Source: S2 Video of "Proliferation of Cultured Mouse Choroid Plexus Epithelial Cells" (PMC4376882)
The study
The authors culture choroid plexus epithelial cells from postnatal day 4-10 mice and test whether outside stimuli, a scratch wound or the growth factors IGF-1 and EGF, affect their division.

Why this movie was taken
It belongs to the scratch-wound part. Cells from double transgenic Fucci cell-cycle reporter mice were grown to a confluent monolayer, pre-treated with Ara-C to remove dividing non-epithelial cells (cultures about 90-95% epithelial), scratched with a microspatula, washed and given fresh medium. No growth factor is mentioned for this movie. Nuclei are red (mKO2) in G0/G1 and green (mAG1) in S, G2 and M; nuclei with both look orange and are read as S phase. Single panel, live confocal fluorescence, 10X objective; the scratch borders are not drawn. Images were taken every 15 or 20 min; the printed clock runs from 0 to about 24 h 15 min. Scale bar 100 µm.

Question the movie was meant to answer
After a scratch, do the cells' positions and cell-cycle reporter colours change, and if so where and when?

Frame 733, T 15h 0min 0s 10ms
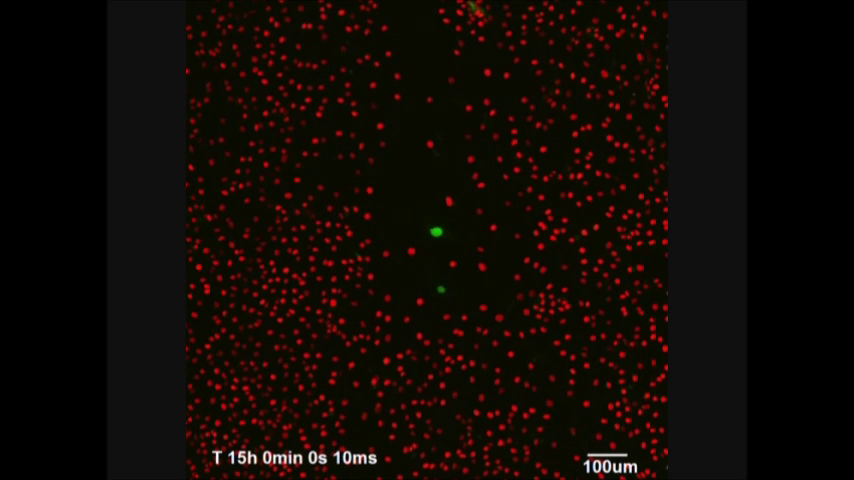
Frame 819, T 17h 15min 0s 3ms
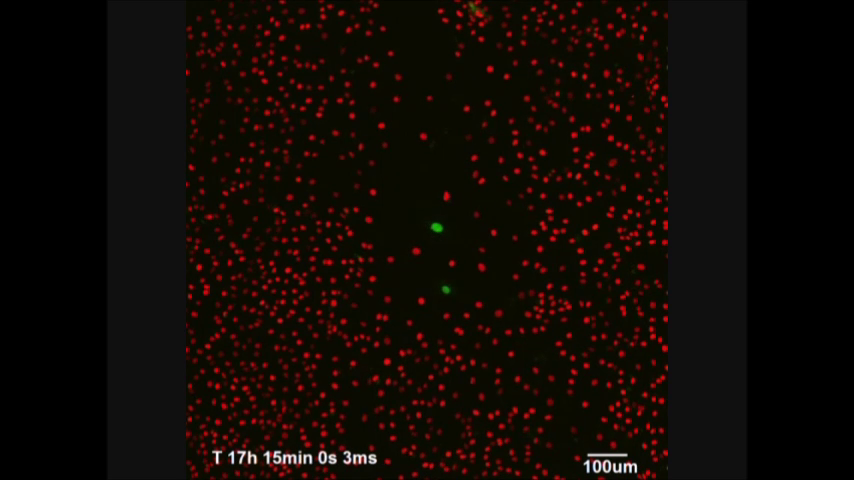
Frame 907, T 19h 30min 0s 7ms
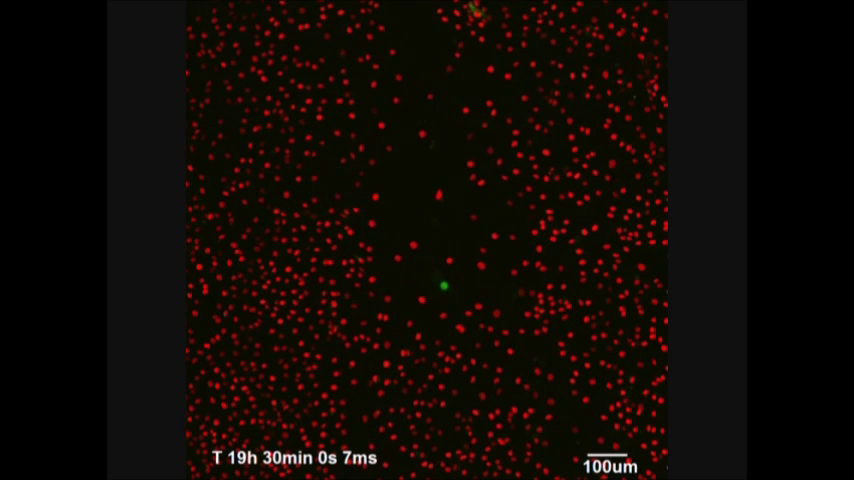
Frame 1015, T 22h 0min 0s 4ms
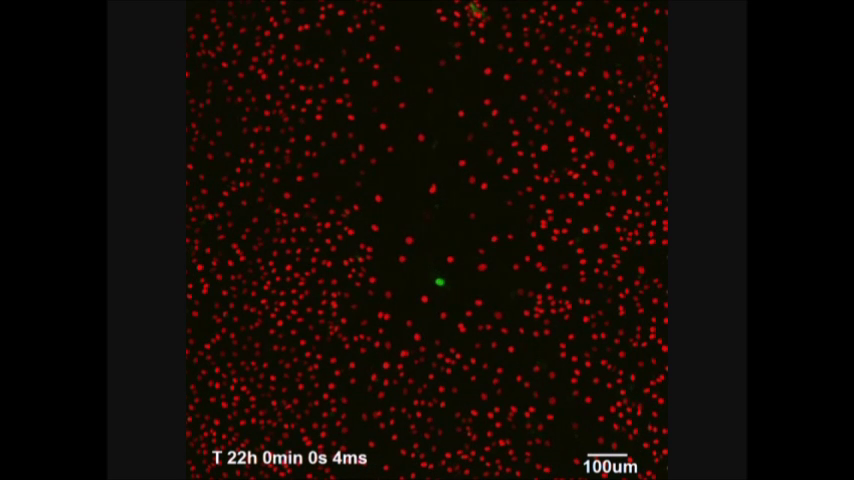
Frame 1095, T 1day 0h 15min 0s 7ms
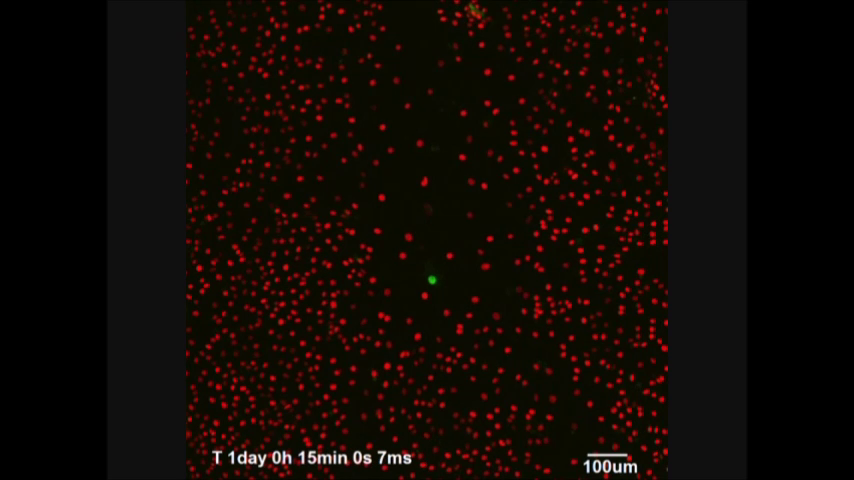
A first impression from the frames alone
A long-lived S/G2 cell drops its geminin reporter without visible mitosis and seems to return to G1 as one dim nucleus. Seen: after more than 17 h as the brightest mAG1 nucleus, this cell fades over roughly 2 h while staying one compact nucleus, is undetectable by 19 h 30 min, and a broad, very dim single mKO2 patch is then seen on the same path (clearest at 22 h to 24 h 15 min). Established: geminin reporter is destroyed when APC/C is active, normally at mitotic exit, but APC/C-Cdh1 can also switch on in interphase after G2 damage. Inference: mitotic skipping that leaves a tetraploid G1-like cell, either from residual Ara-C damage or as a wound-associated route to polyploidy. It would mean an mAG1-positive cell in this assay does not necessarily add a cell. Only one cell did this, and the mKO2 patch is faint.

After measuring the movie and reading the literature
A cell marked for division may skip it
In a scratched layer of mouse choroid plexus cells, one cell that the paper counts as divided slowly lost its "about to divide" marker over about two to three hours while its nucleus stayed compact, unlike a neighbour that divided plainly, so it may have skipped division; its DNA content was not measured.

Three limits come first. DNA content was never measured; the movie cannot separate one nucleus from two touching ones, since an accepted daughter pair also appears as one blob; and the bright-field version cannot rule out mitosis, because it barely registers a division that the fluorescence shows plainly.

Fucci nuclei are green from S phase until the geminin fragment is destroyed, normally at the end of mitosis, so losing green is easily read as dividing. One cell in the scratch gap tests that reading. Its green stayed on a plateau for hours and then fell over about 2.5-3 h, from 90% to 10% in about seven images, reaching near background at 19 h 30. All that time it was a compact oval whose spread never grew. Another green cell brightened meanwhile, so bleaching and focus are excluded. Weak red then rose at the place where the green had vanished.

Two clear mitoses show what was missing. At 12 h in the same movie, a second cell's green filled the whole cell in one image and was gone within an image or two. In the growth-factor movie a cell rounded up, its green spread, and it faded over about five images. That second case shows that a slow fade alone does not prove skipped mitosis; the absence of any spread is the stronger evidence. A third loss there showed no visible rounding.

The source paper marks the gap cell with a yellow arrowhead and says that both its marked cells divided into paired red nuclei. It enlarges only the other one. For the gap cell the figure shows one dim oval at 19 h and a faint curved patch at 24 h, which neither proves nor disproves a pair. S1 Fig shows two green nuclei after a scratch that look large, one lobed; G2 nuclei are large anyway.

The best reading is G2 exit without mitosis, at a little better than even odds. APC/C-Cdh1, tetraploidy and Ara-C damage are inferences. The behaviour is known: etoposide-treated mouse epithelial Fucci cells turn from green to red without division and are tetraploid (PMC3277280).

This is one cell in one field, with no repeat in four independent movies. Its value is a caution about one printed example: this cell should not be counted as a division without the raw z-stack from 17 to 24 h or a DNA stain.

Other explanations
1) Ordinary mitosis, as the source paper says: about 20%. For: caption "paired red nuclei"; curved, elongated patch in Fig 2A at 24:00; the S5 mitosis also lost green over about 5 images; 1 S5 loss showed no visible rounding. Against: no envelope breakdown or spread in any image; one dim oval at 19:00 in Fig 2A.
2) Mitosis after the green was nearly gone: about 8%. Not excluded; bright field would probably not show it.
3) Reporter shut-off, leak or slow death: about 12%. For: loss of signal does not prove destruction. Against: no fragments, and mKO2 rises.
4) Red patch is another cell: about 5%. Against: continuous place and gradual rise.
5) Bleaching, focus or display change: excluded.

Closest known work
Nearest, opened in passages: PMC3277280. Etoposide-treated NMuMG/Fucci2 cells go from green to red without division, envelope breakdown or chromosome condensation, and prove tetraploid. Same: reporter behaviour without mitosis in mouse epithelial cells. Differs: cell line, drug present, DNA measured. Left as new: only the setting, one primary choroid plexus cell after Ara-C, recovery and scratch, and that it is one the source counted as divided.
Abstracts only: PMC7619399 (p53/p21 mitotic bypass after replicative stress); PMC12871375 (p21-driven G2 exit); PMC6703715 and PMC7860123 (wound-induced polyploidy in fly epithelium).
PMC4376882 (source, opened): same cell, read as divided. One search for choroid plexus polyploidy found nothing on point.

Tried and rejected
Bleaching, focus and display drift: rejected. Repeated frames: each image spans roughly 10 file frames, so the fade was counted in images. Two-lobe test of the red patch: inconclusive, since B's pair is unresolved too. Bright-field rounding test: failed its positive control B, so my earlier use of it for A is withdrawn. Cell C (orange at T0) lost mAG1 between about 1 and 2 h while keeping bright mKO2: not counted, it may have been just out of mitosis. S5 cell at (634,396) only dims. Explant tracks unreliable.

